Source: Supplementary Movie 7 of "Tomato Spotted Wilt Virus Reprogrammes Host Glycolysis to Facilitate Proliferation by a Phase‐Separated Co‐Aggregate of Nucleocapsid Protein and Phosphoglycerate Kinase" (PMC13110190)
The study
The authors express the viral nucleocapsid protein (N), which forms granules called inclusion bodies in the cytoplasm, in Nicotiana benthamiana leaves. They test how a host glycolytic enzyme, ATP and a small molecule affect these granules.

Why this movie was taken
It is a FRAP (fluorescence recovery after photobleaching) test of granules in leaf cells expressing wild-type N fused to YFP, delivered by Agrobacterium, at 48 h post-infiltration. A laser bleaches fluorescence in a chosen region, and the region is then followed. Green is N-YFP; no other marker is shown. It is a single confocal view with a 10 µm scale bar. No clock is printed; the matching figure legend gives one image every 2.59 s for 168 s, and the file has 63 frames. The text does not say which granule was bleached or in which frame.

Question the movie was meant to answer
After part of the N-YFP fluorescence is bleached, what happens to the signal in the bleached region over time?

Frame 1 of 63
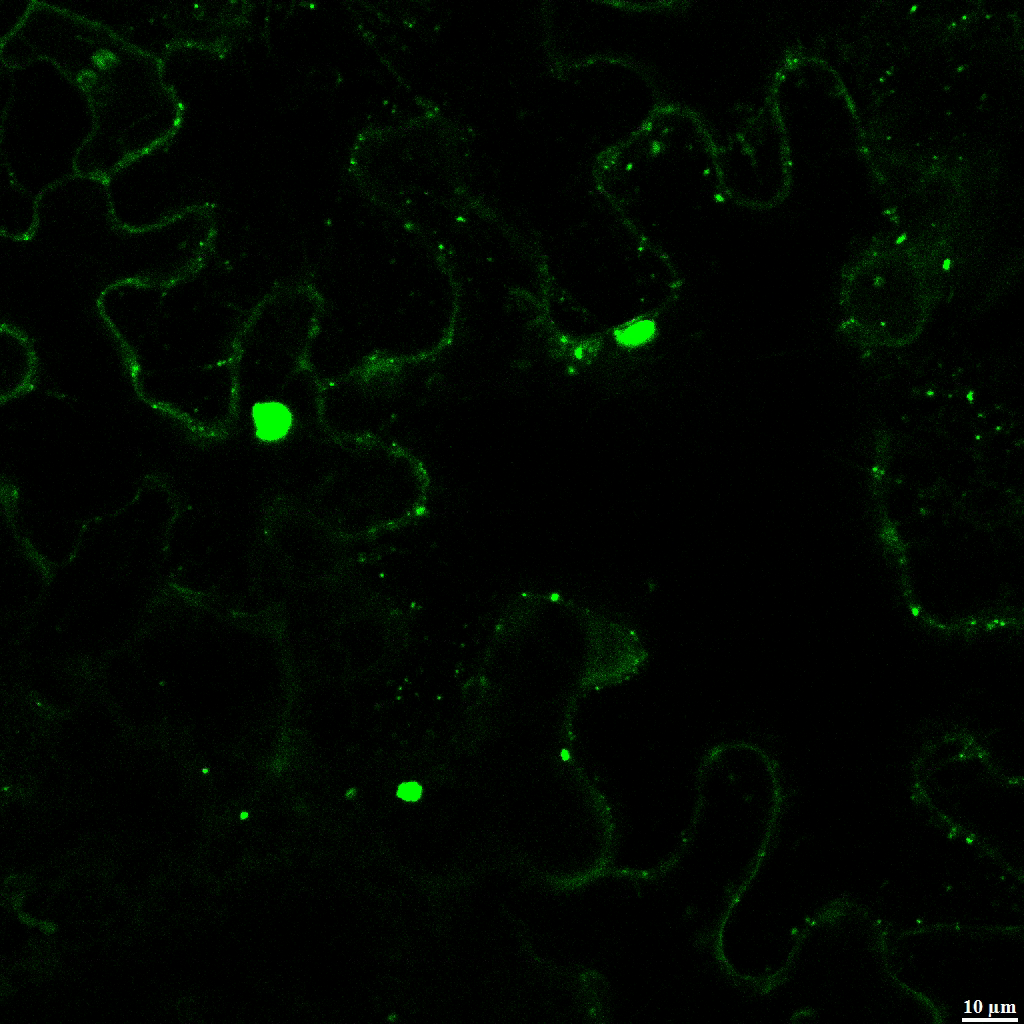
These are epidermal pavement cells of a *N. benthamiana* leaf, making viral N-YFP from Agrobacterium-delivered DNA. A large central vacuole presses the cytoplasm into a thin layer along each lobed wall, so diffuse N-YFP traces the jigsaw outlines of the cells and leaves their interiors dark. In tospovirus infection, N binds viral RNA and packages the genome; N also self-associates into oligomers [PMC4326804], and here it sorts into two pools: a dim one spread through the cytoplasm and a concentrated one in granules.

The granules range from many submicron puncta along the cell edges to a few inclusion bodies roughly 4–7 µm across. The largest is about as wide as it is long but flat-sided and slightly lobed, not a smooth sphere, while another lies elongated against the cell margin, perhaps shaped by the narrow cytoplasm. Small granules probably grow by recruiting N or by fusing, though one frame cannot show either. The biggest bodies are saturated, so their internal structure and modest intensity changes would be hidden.

No granule looks bleached yet, so this is probably the pre-bleach state. Bleaching will destroy YFP fluorescence without removing N. Any return of signal must then come from unbleached N-YFP moving in, from the cytoplasm or from elsewhere in the same granule; persistent darkness would suggest N is held in a solid-like aggregate.

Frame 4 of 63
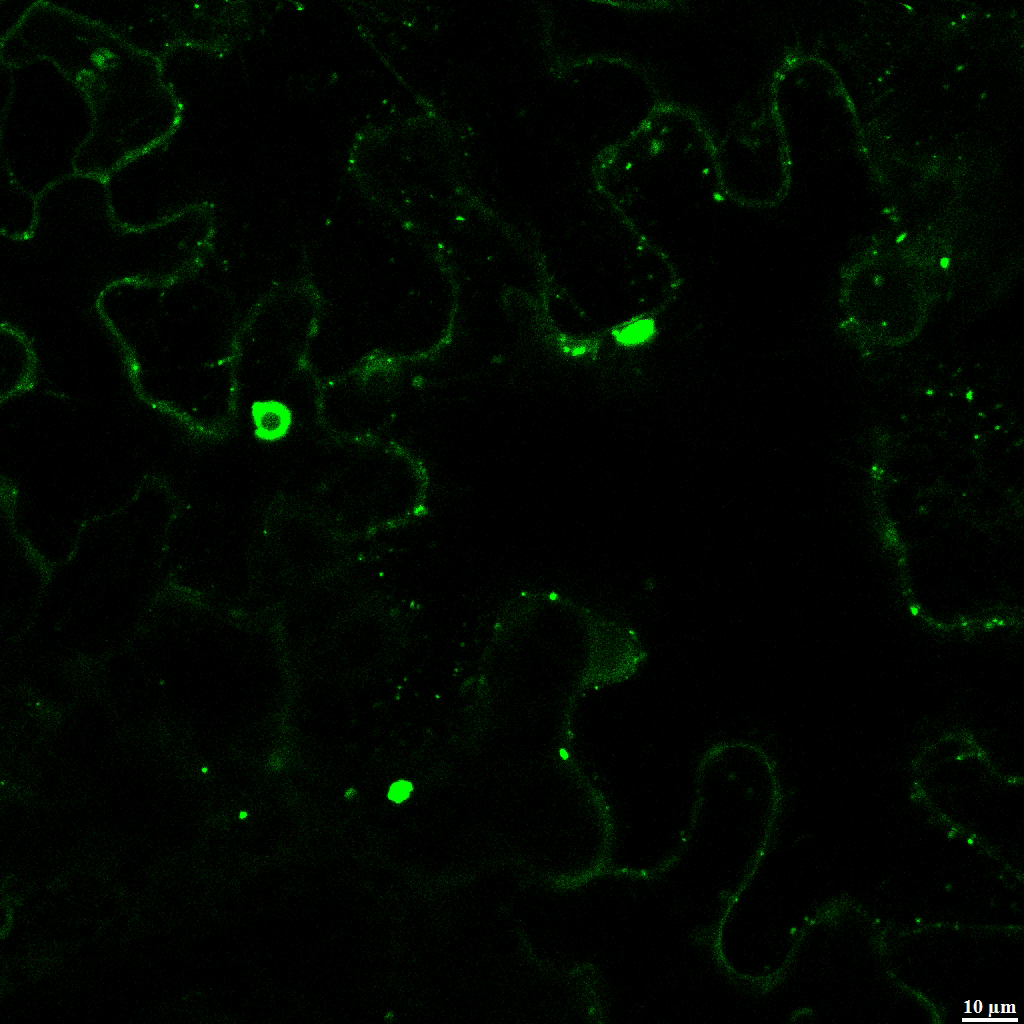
The largest inclusion body has now been bleached near its centre. It was intact through frame 3, and in frame 4 a round dim spot about 3.5 µm wide lies inside a complete bright rim. The N protein there is presumably still in place with its YFP destroyed; about a third of the saturated level remains.

Because unbleached N-YFP surrounds the spot, the shortest refilling route is from within the same granule, so this mainly tests internal mixing; exchange with the dim cytoplasmic pool would probably contribute less. The spot's edge is still fairly sharp, so N did not mix across the granule during the bleach and first scan, unlike what a freely diffusing protein would do. One image cannot separate a slow, viscous liquid from a solid. The saturated rim could also lose signal unnoticed.

Meanwhile an unbleached inclusion body in a lower cell shifted about 1.5 µm and its long axis swung by roughly 30°, so it was carried and turned, probably by cytoplasmic streaming. Beside the elongated body, a small granule moved about 4 µm to the edge of its cluster. The bleach step probably took several seconds, so the shift between frames 3 and 4 need not have been fast.

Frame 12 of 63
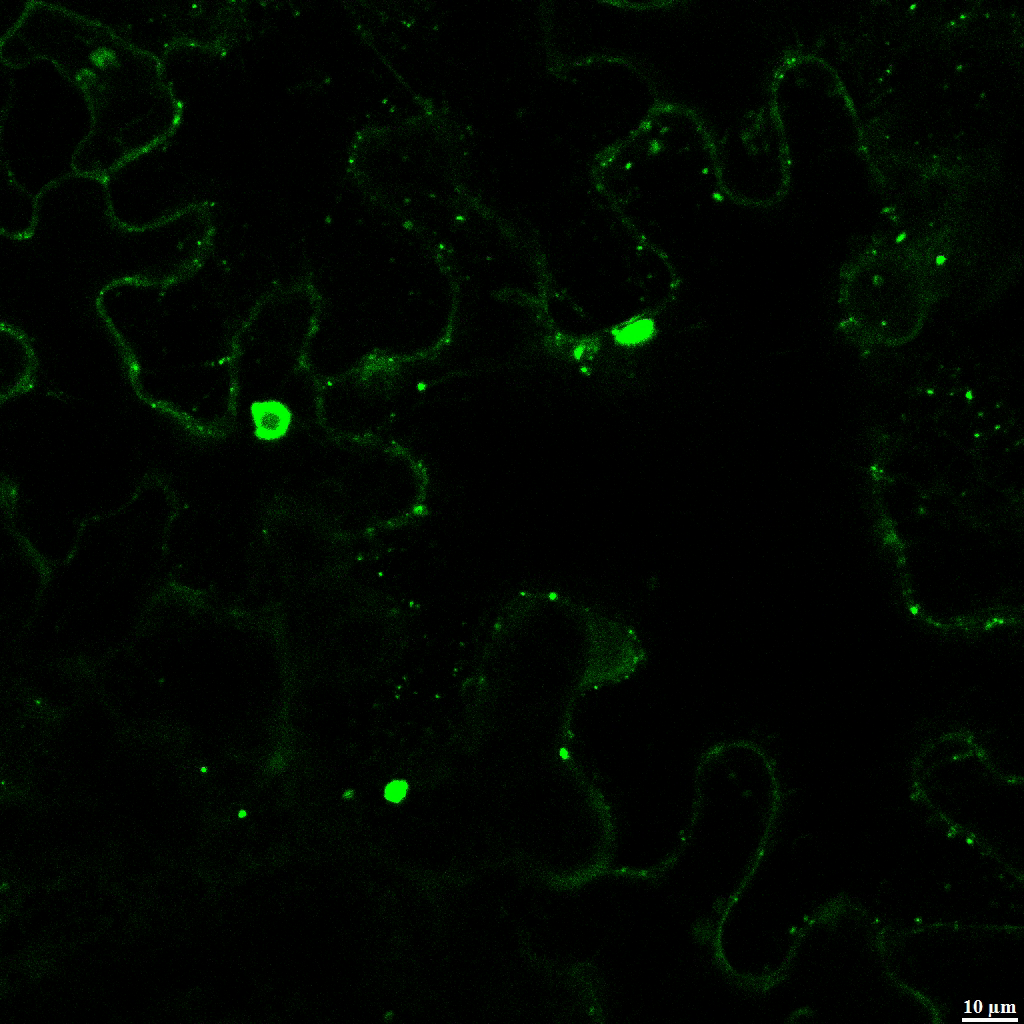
N-YFP inside the bleached inclusion body is returning slowly but steadily. About 21 s after the bleach, the core has risen from roughly 36% to 49% of the saturated level, inside a rim that is still saturated. A freely diffusing protein would cross this distance in about a second or less, so most N here is probably held by N–N contacts and perhaps by bound RNA. The middle of the core has gained as much as its margin, whereas slow diffusion from the rim alone should leave the middle lagging. In models of condensates, recovery limited by diffusion inside the body shows such a gradient, while recovery limited by binding does not [PMC13645380]. N may thus be limited by letting go of its partners, or some may enter from above and below the focal plane.

The surrounding cytoplasm is clearly active. A dim, unfocused granule sharpens by frame 5 at the end of a faint cytoplasmic strand and stays there, so it moved into the focal plane rather than newly assembling. In the cluster beside the elongated body, the small granule cannot be told from the largest one in frames 5–7, and a granule then separates on another side by frame 12; overlap in depth or brief fusion and fission would look the same.

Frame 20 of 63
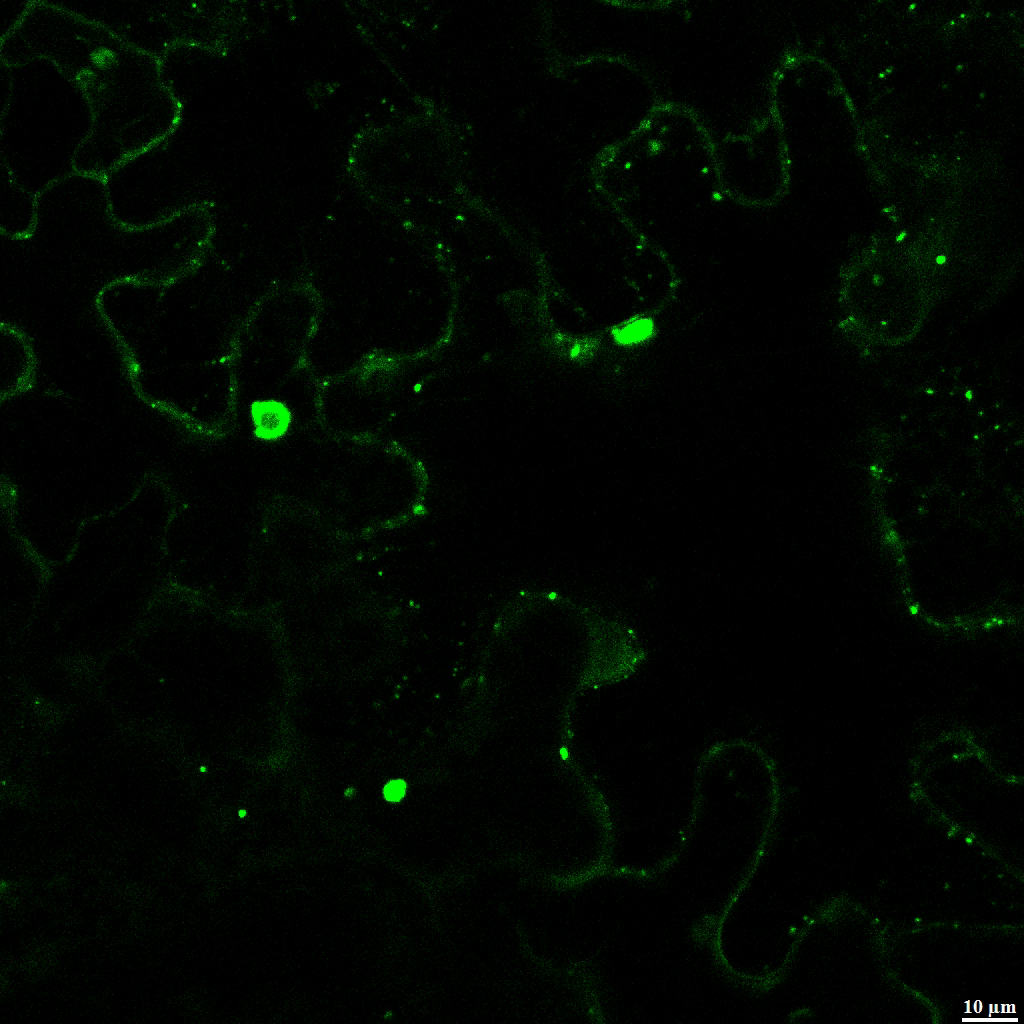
N-YFP keeps moving into the bleached core of the inclusion body, slowly but without reversing. About 41 s after the bleach, the core has reached nearly 60% of the saturated level, up from about half 20 s earlier, while the surrounding rim stays saturated. This gradual rise strengthens the earlier evidence that some N is mobile and makes a fully rigid aggregate unlikely. The middle and margin of the core still brighten almost together, so the signal gives no sign of a front advancing from the rim. Unbleached N from the same body may spread faster than its N–N and perhaps N–RNA contacts turn over, or supply from above and below may add to it. An immobile fraction remains possible because recovery is far from complete. The granule's slightly lobed outline hardly changes, so the exchange is molecular and needs no reshaping of the whole body.

Outside it, the small granule at the end of the cytoplasmic strand wanders back and forth by 2–3 µm with little net travel, as if held by the strand. In the cluster beside the elongated body, the recently separated granule draws back and is no longer distinct by frame 20, either because it overlaps the larger granule or because it has left focus.

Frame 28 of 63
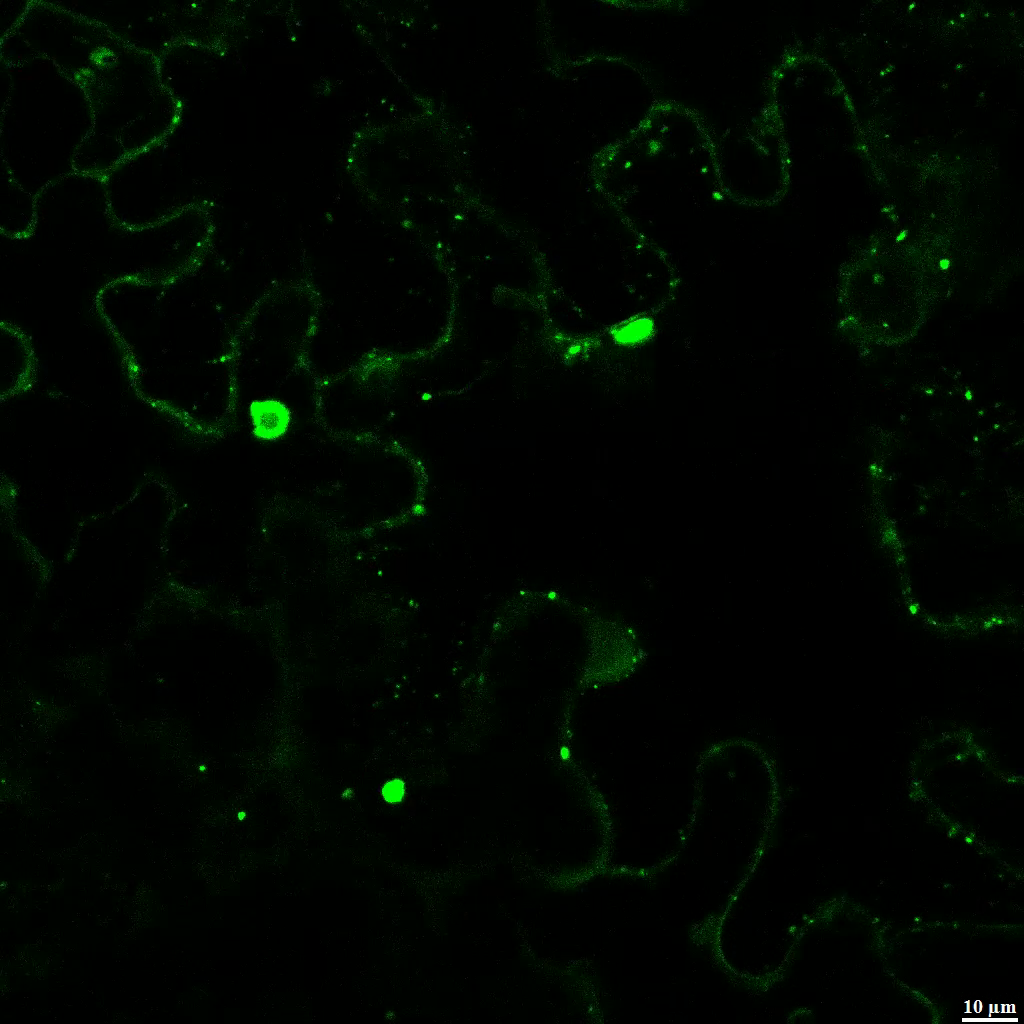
N-YFP is still refilling the bleached core of the inclusion body, but only by a small further amount. About 62 s after the bleach, the core looks slightly brighter than it did 21 s earlier, at a little under two-thirds of the saturated level, yet it remains clearly darker than the rim. This fits slow rearrangement of N within a viscous body, or a mobile fraction moving among N that stays bound. The rise is slowing, as expected when the pool of exchangeable N is partly mixed, but is too small to tell whether recovery is nearing a plateau.

The cytoplasm rearranges much faster. The small wandering granule still sits at the end of its thin, faint strand, probably a transvacuolar strand. It moves nearly 4 µm by frame 27, then partly back by frame 28, as if tethered to the strand. In other work in this host, granules of a rhabdovirus phosphoprotein are tethered to the ER and move along actin [PMC8887900]; neither is labelled here. Near the elongated body, a broad cytoplasmic patch narrows into a short projection, while the large inclusion bodies barely move.

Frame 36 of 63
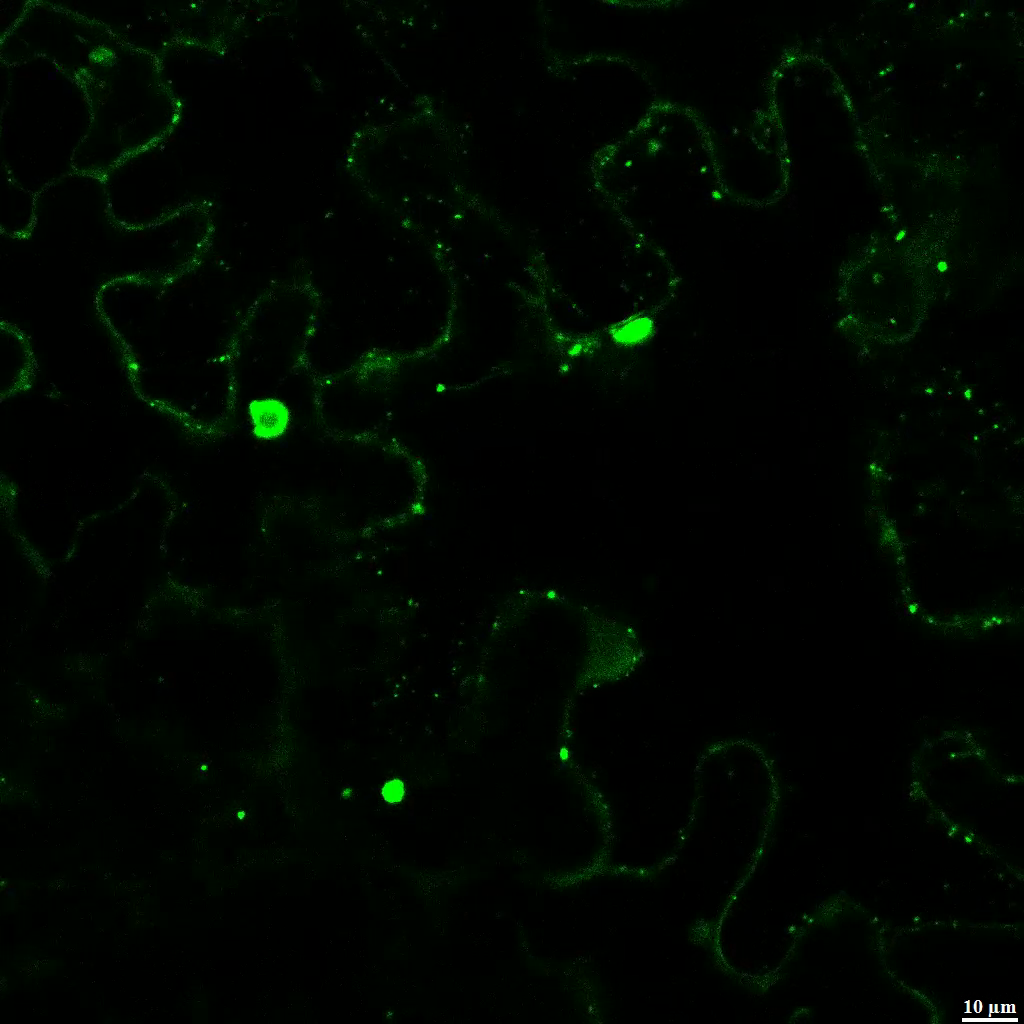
N-YFP continues to enter the bleached core of the inclusion body, and the remaining dim patch is smaller as well as slightly brighter. About 83 s after the bleach, the core stands at about two-thirds of the saturated level. The patch seems to draw in from its edges, but its margin was brighter from the start and reaches saturation first, so nearly even brightening of the whole core would also shrink it. The narrowing therefore does not show that N comes mainly from the rim. Most N probably changes partners slowly, but the core remains incomplete, so some N may still be immobile. The granule keeps its lobed outline, with no sign of quick, liquid-like rounding.

The small granule on the strand now drifts about 3 µm toward the elongated body, mostly in one direction rather than back and forth. The strand stays attached, so the two probably move together. Nearby, the blunt cytoplasmic projection thins into a branched strand. The largest granule of the cluster is drawn out at first, and a faint granule is separate below it by frame 32, then sharpens by frame 34. It may have split off or only moved out from beside the larger granule into focus.

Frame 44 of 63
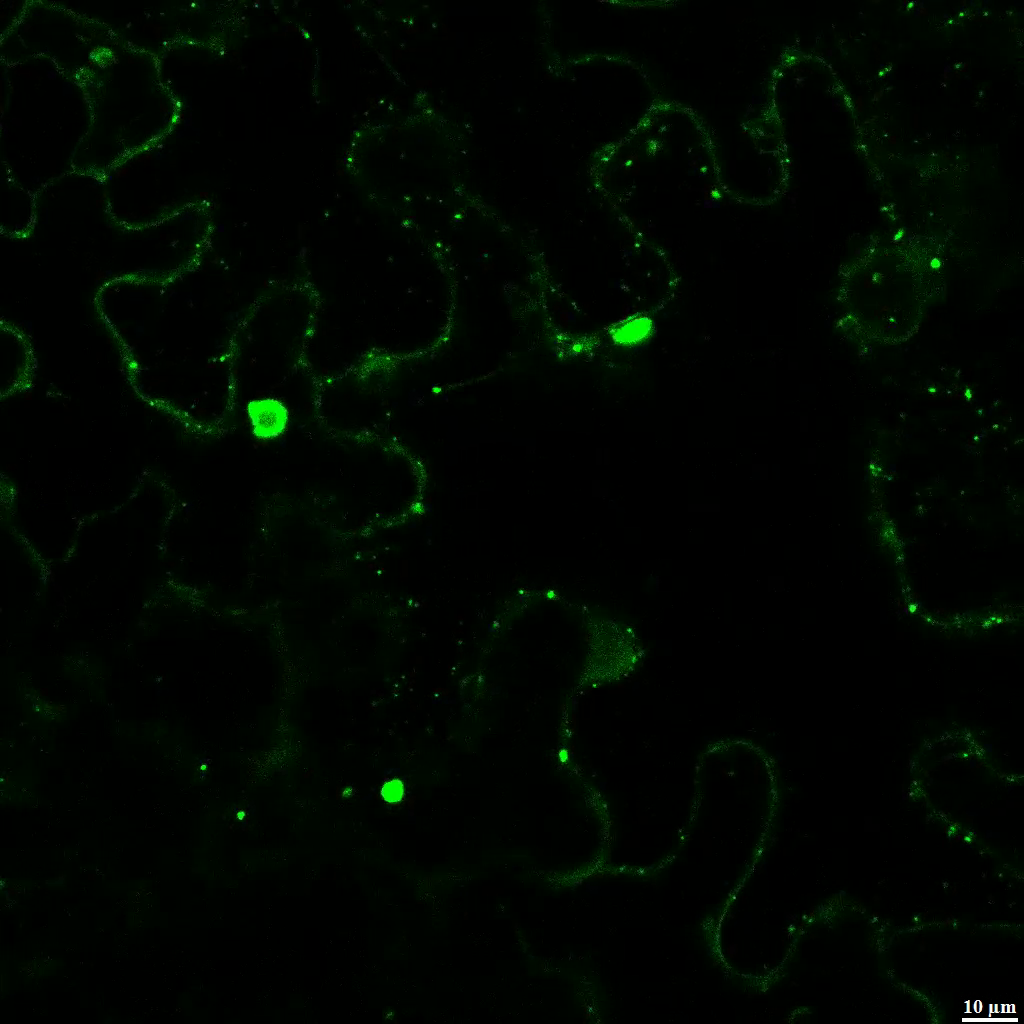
N-YFP exchange into the bleached core is still incomplete about 104 s after the bleach, and progress over these 21 s is slight. The core is a little brighter, near 70% of the saturated level, and the dim patch barely shrinks inside the saturated rim. Recovery is slowing, either because the mobile N has largely redistributed and some N stays bound, or because the remaining exchange is simply slow. Clipping at the rim prevents a reliable recovered fraction. The body keeps its lobed outline, so molecular exchange is still not accompanied by rounding. By contrast, the unbleached body in the lower cell, clearly oval when it shifted early on, has become nearly round with no change in its area, either by relaxing or by turning in depth.

The granule on the transvacuolar strand stops its drift toward the elongated body: it swings about 3 µm between frames 37 and 39, then returns, with under 1 µm of net movement. This favours tethered wandering over sustained directed transport. The branched strand fades. The small granule below the cluster swings round to its far side by frame 43 and dims in frame 44, still separate from the larger granule, so it has moved rather than vanished or fused.

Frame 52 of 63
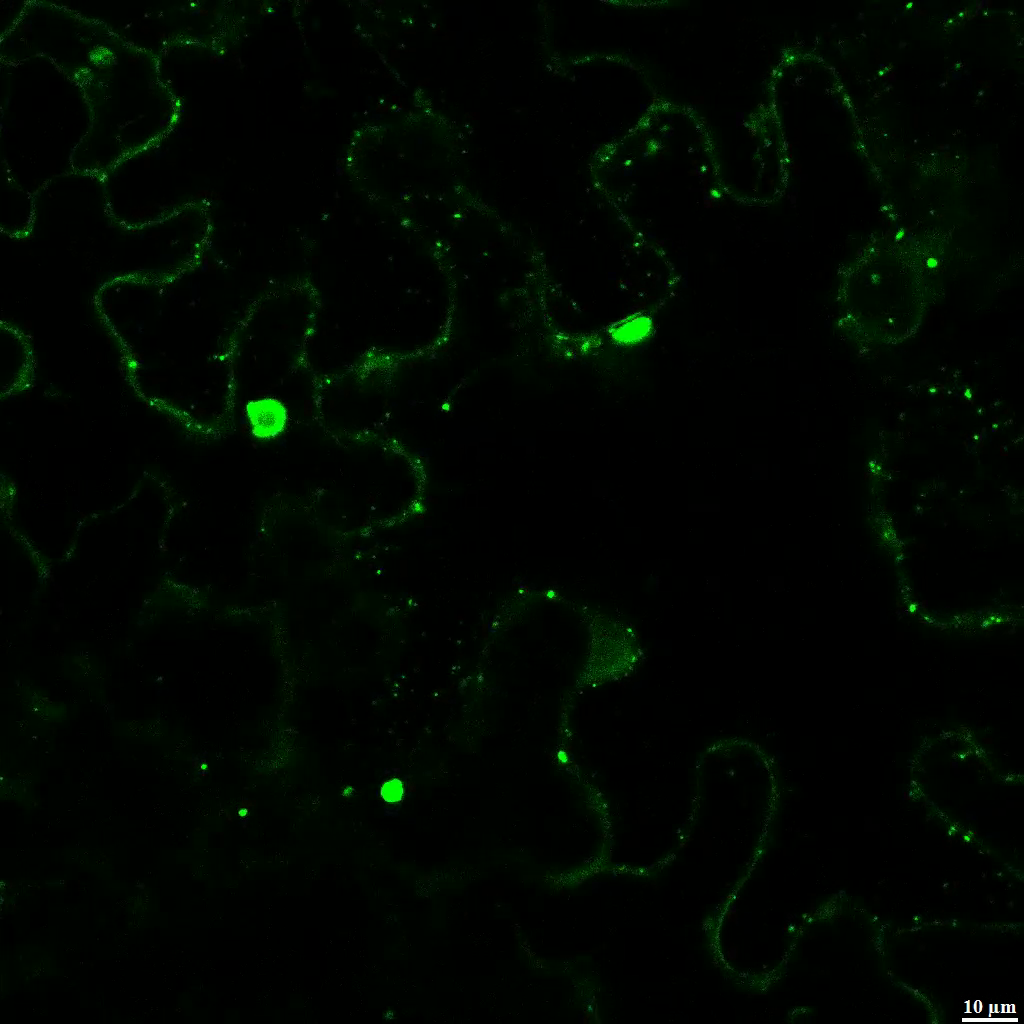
N-YFP is still entering the bleached core of the inclusion body, about 124 s after the bleach. The core is a little brighter, at just over 70% of the saturated level, and the dim patch somewhat smaller, but it remains clearly darker than the saturated rim. This modest gain argues against exchange having stopped by frame 44, so slow mixing continues to explain at least part of the unfinished recovery. It does not rule out a bound fraction of N, and the clipped rim still prevents a measure of how much has recovered. The lobed outline persists, so molecules rearrange faster than the body reshapes, as would fit a viscous or partly gel-like material.

The tethered granule moves about 3.5 µm deeper into the vacuolar space, mostly after frame 47 and with a partial return at frame 49. Its strand changes from nearly straight to bent, supporting linked motion driven by cytoplasmic or strand movement. In the cluster beside the elongated body, the small granule brightens again and moves under the cluster without joining it, while the largest granule appears to shrink, probably as it leaves focus.

